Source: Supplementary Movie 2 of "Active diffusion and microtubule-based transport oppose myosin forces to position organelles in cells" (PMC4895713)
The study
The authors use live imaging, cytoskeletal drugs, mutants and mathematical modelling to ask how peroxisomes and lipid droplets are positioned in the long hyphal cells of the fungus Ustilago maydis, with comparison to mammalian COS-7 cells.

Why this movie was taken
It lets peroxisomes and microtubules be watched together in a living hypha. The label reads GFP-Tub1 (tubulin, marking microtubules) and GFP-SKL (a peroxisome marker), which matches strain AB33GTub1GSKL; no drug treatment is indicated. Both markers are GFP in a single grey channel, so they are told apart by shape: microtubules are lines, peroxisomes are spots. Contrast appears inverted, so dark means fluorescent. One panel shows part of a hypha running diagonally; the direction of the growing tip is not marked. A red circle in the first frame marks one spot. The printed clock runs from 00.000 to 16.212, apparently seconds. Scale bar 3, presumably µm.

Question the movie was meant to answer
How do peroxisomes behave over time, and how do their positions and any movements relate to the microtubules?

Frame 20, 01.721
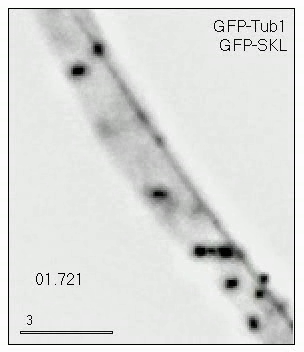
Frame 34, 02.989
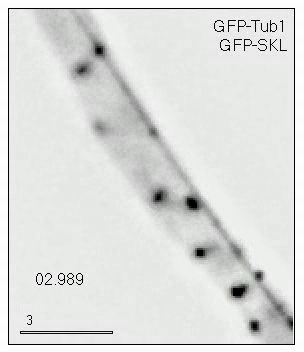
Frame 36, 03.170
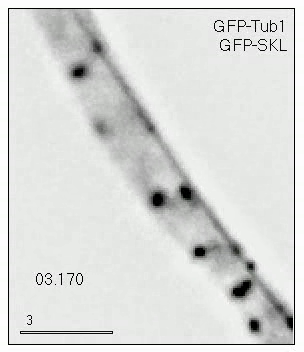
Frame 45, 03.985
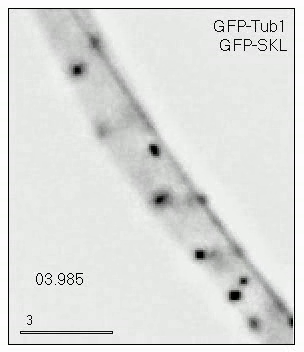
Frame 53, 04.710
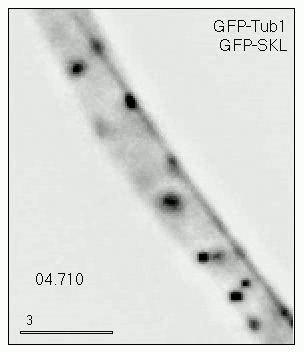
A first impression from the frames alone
A tugged smear becomes a lasting separate spot: motor-assisted fission or release of a clinging small peroxisome. Seen: a faint smear lies beside this peroxisome from the start. At about 1.2-2.1 s a beaded link joins the peroxisome to the runner and tilts as the runner leaves. A stub stays for several seconds, sharpens, and from about 7.1 s is a distinct spot up to about 0.8 µm away. It remains separate to the end, later lying nearer its old neighbour along the opposite side. One apparent body with a tail has become two. Known: peroxisomes can elongate before dividing. Inference: a passing motor-driven organelle may have drawn out a tubule that later pinched off. A small, dim peroxisome already there and coming into focus is simpler.

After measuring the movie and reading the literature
Faint neighbour becomes visible; fission not shown
In one fungal cell a faint smear beside a peroxisome later becomes its own spot, but it was there before another peroxisome passed and was about as bright afterwards, so it is more likely a small separate peroxisome coming into focus than a piece pulled off, although the movie cannot prove it.

What cannot be tested comes first: whether smear and peroxisome were ever one membrane. The movie is one plane, one colour, with clipped brightness, and this is one event in one cell.

Peroxisomes in these hyphae crowd, jiggle and are sometimes carried along microtubules. The first reader saw a resting peroxisome with a faint smear, a passing runner apparently linked to it, and finally two spots, and asked whether the runner pulled one off.

The sequence is real. The smear is visible from frame 1. In frames 14-23 parent, smear and runner form a bar; in frames 20-21 its weakest point reaches 191-211 grey levels, where blur overlap predicts about 138-147. The companion separates at about frames 81-86 and stays 0.6-1.0 µm away to the end.

The causal reading is not supported. The smear stood 69±15 then 102±12 above cytoplasm before contact, and 76±6 and 79±7 after a short transient. It formed its own peak over two seconds after the runner left and separated about 5.5 s after.

Some measurements cut against my preferred reading. The bridge exceeds overlap. The parent's background-corrected signal fell from 25.9 to 19.7 by separation, as fission would predict; but the fall was gradual and reversed to 25.2 by frames 101-115 while the companion stayed apart, which fits depth movement better than lost content. The upper reference peroxisome did not blur in step, so any depth change was local, and the correlation with parent blur is weak.

Ordinary examples exist. In this movie one independently visible small peroxisome joins the lower neighbour, moves off, then looks like its tail. In Movie 5 one spot fades and returns sharp without contact in the frames viewed. In Movie 6 one blurred signal becomes two sharp spots with no runner, though division there is not excluded. Movie 7 has bridges that form and resolve. That is 3 of 4 other movies, judged by eye; proven fission after contact, 0 of 4.

The source reports transient peroxisome connections. Motor pulling on peroxisome membranes is described in engineered human cells. Only contact-assisted division would be new.

I infer a separate small peroxisome becoming visible (about 70%), with spontaneous division next (about 18%) and runner-assisted division unlikely (about 7%). The first reader's own 'simpler' alternative is the one to keep.

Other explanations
1. Spontaneous division of a tailed or dumb-bell peroxisome, unrelated to the runner. For: one apparent body with a tail resolves into two; parent loses about 24% by separation. Against: the loss began before separation and reverses by frames 101-115. About 18%; not excluded.
2. Runner-assisted tubule and fission or release. For: excess bridge and its tilt in frames 19-23. Against: smear existed before; returned to baseline after; long delay. About 7%.
3. Runner deposits material. For: its clipped core falls from about 50-60 px to 0 at frame 25. Against: recovers to 44-59 px by frames 32-37. About 3%.
4. Display or compression artefact. Against: compact spot tracked over 90 frames. About 2%.
The bridge may be three organelles in a row or a true transient connection; not separable.

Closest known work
PMC4895713 (source, opened in parts): nearest. Same organism and marker; transient connections between peroxisomes. It does not single out this event or, in the parts read, claim fission.
PMC5888202 (opened): motor pulling through MIRO1 elongates tethered peroxisomes and raises their number in engineered human cells; protrusions can meet other peroxisomes and retract. Differs: no passing peroxisome, other cell type.
PMC5176036 (opened): review of endosome-driven peroxisome motion in fungi; no tug-induced fission in passages read.
PMC3334907, PMC7175800: search openings only, fission factors in other fungi.
Left as new: only the untested idea that a passing peroxisome helps another divide.
Reference 42 of PMC5888202 on transient interactions was searched for and not found.

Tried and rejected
Two-Gaussian fits: usable after frame 84; smear and link phases hit the width limit, so those fluxes were not used. Strict mass conservation: not possible with clipped cores. My first uncorrected aperture suggested the parent lost nothing; background correction shows a gradual, reversible 24% fall, so that claim is withdrawn. Whole-field focus shift: not supported by the upper reference peroxisome. Link as simple blur overlap: rejected for frames 19-21.

